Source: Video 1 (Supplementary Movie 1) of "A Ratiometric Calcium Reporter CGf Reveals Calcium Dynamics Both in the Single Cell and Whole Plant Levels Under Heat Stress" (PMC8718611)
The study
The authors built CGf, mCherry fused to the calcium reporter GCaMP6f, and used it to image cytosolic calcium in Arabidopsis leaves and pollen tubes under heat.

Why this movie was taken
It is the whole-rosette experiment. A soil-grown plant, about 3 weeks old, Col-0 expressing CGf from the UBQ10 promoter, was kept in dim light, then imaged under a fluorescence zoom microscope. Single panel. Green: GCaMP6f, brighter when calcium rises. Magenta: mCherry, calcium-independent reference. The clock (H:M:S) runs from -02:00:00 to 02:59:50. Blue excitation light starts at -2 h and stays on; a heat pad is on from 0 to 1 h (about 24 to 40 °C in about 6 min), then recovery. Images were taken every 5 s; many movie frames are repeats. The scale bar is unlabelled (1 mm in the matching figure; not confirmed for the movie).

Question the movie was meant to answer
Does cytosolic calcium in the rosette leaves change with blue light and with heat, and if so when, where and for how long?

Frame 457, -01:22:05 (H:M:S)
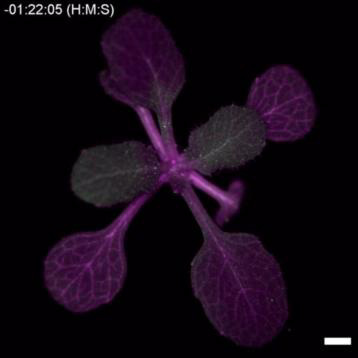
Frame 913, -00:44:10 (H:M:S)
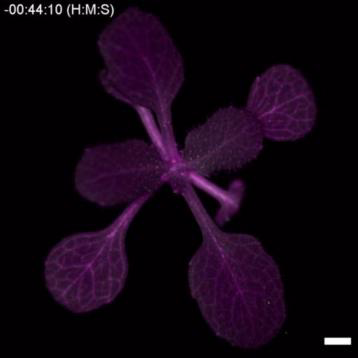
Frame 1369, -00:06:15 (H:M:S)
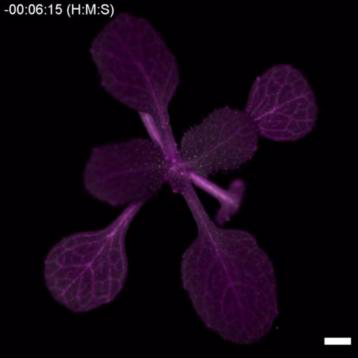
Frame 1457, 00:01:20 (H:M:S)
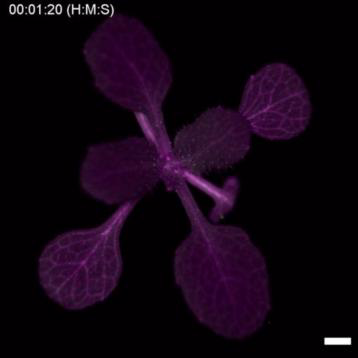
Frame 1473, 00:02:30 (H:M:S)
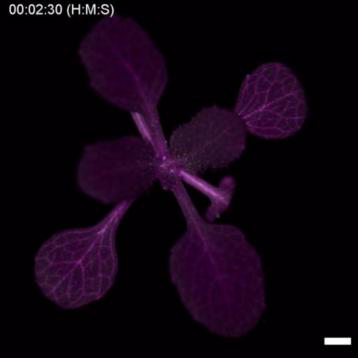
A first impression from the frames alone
The same young blade recovers in opposite directions after light and after heat. Seen: after the blue-light rise the left blade's base is already mCherry-dominated at -01:22 while its distal part stays raised, and it clears from base to tip by about -01:03. During heat the tips and margins of both blades fall first, and at 17:05 GCaMP6f remains only around the bases, proximal midribs and apex, clearing last there. Inference: a fixed base-to-tip difference in pump capacity, reporter level or bleaching cannot give both orders. The direction seems to be set by where entry starts or by how the stimulus arrives (outside-in warming versus base-first light response). The background does not mention this reversal.

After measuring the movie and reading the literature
Young leaves calm oppositely after light and heat
In both of the young leaves measured on one Arabidopsis plant, the calcium rise caused by blue light faded from leaf base to tip, whereas the rise caused by heat in the same leaves about 80 minutes later faded from tip to base.

The decisive tests cannot be run here: there is one plant, no temperature map, no swapped order of light and heat, and only a display movie. The cause is therefore untested. What is seen is solid. In 2 of 2 young blades beside the apex, the late part of the blue-light calcium signal retreats from base to tip, and the heat signal about 80 min later retreats from tip to base.

In the left blade, half-recovery falls at -78 min proximally and -69 at the tip after light, but at 19 min proximally and 8 at the tip in heat. All 6 of 6 strips agree in sign (light rho +0.59 to +0.99, heat -0.92 to -0.99). At 12 min of heat the left proximal blade keeps 0.66 of its peak and the tip 0.15; at -74 min the values are 0.18 and 0.69. The next two older blades show the same signs more weakly.

Several measurements limit this. The first fall from the light peak is not reversed: it is near-simultaneous on the left and tip-first along the right midrib. Under absolute thresholds the right blade shows no base-first order in light. The left proximal blade has the longest total elevation in both episodes. Heat starts slightly earlier distally in all six blades.

The light signal includes a second wave that peaks at -98 min in the apex, about -85 in young blades, then -76 and -70 in older ones, and is rare or absent in the oldest. Base-first clearing is largely its trailing edge. Heat rises near-synchronously but lasts 4-5 min at tips and 10-18 min proximally while the pad is still on, so this is adaptation in warmth.

The reader's inference is partly supported. Reporter level, bleaching or a fixed clearance gradient alone cannot give both orders; a gradient plus earlier-ending input proximally could. Outside-in warming is not shown, since older blades farther out outlast young tips, but the onset order and the insulated pot keep it alive.

The source plots the second light peak (Figure 4C) and three heat patterns without positions (Figure 4E), not the reversal. All 53 long-lasting heat regions in the young blades lie proximally, but short ones occur widely, so position explains at most part of those patterns. Salt-induced outward calcium waves that differ with leaf age are known. Opposite recovery order in one leaf was not found in ten searches. Raw kymographs from the paper's five plants, with thermal imaging, would settle it.

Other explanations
1. Uneven warming (edges warm and settle first, centre later). For: slightly earlier distal onset in 6 of 6 blades; the chamber insulates the pot from the pad, so the cool pot lies under the apex, and no temperature map exists. Against: half-rise differs by about 0.6 min but half-recovery by about 11 min; older blades reaching farther out keep signal longer (about 13-15 min) than young tips (about 8 min). Not excluded. Likelihood 35% as main cause of the heat order.

2. Fixed base-to-tip clearance (pump) gradient. For: slow base fits heat. Against: light clears the proximal blade before the tip. A gradient alone is excluded; combined with input that ends earlier proximally in light it is not. Likelihood of contributing 20%.

3. Reporter level, bleaching, clipping, focus, trichomes or apex glow. Against: ratio, per-position normalisation, medians, no saturation; proximal blade ratio (about 1.5) exceeds apex ratio (about 1.0) in heat. For: compressed display movie, and absolute thresholds fail in the right blade in light. Likelihood 5-10%.

4. History: light always came first, and could alter the later heat response. Untested. Likelihood 10-15%.
These are not mutually exclusive.

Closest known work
PMC8718611 (source, opened): nearest. Same data; has the second light peak of young leaves and three heat durations. Left as new: the position along the blade and the opposite late order.

PMC3927637 (opened, passages): nearest outside the source. Root salt stress gives calcium signals running from petioles to leaf ends, with a slow second wave in mature but not young leaves. Same: outward spread and an age-dependent second phase. Differs: salt; no comparison of recovery direction between stimuli; age dependence the other way round.

PMC10511701 (opened, passages): touch gives a tip-to-petiole calcium wave; concerns spread, not recovery order.
PMC12411437 (opened, passages): systemic wound responses and CNGC2/4; nothing matching in the passages read.
PMC4915525 (opened, passages): phototropin-linked calcium within mesophyll cells; no leaf-axis pattern in the passages read.

Ten searches gave no report of opposite recovery order in one leaf; they cover only openly licensed papers by title and abstract.

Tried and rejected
- 'The whole decay is reversed': rejected; only the late part is.
- 'The base is raised for less time in light': rejected; total time above baseline in the left proximal blade is the longest in light too (33-36 min against 17-23 farther out), and light area under the curve is not distal-biased.
- 'All three heat patterns of the paper are positions': rejected as a general claim. Long regions map to the proximal young blades, but short and middle ones are mixed in older blades, and long ones number only 4, 0, 0, 0 there.
- 'Heat recovery follows tissue age across the rosette': rejected; young tips about 8 min, oldest blades about 13, other blades about 15, young bases about 20, apex over 25.
- 'Heat onset is simultaneous': narrowed to near-synchronous, slightly earlier distally.
- Saturation, mCherry change, trichomes, apex glow: insufficient.
- Video_2 as replicate: unsuitable.

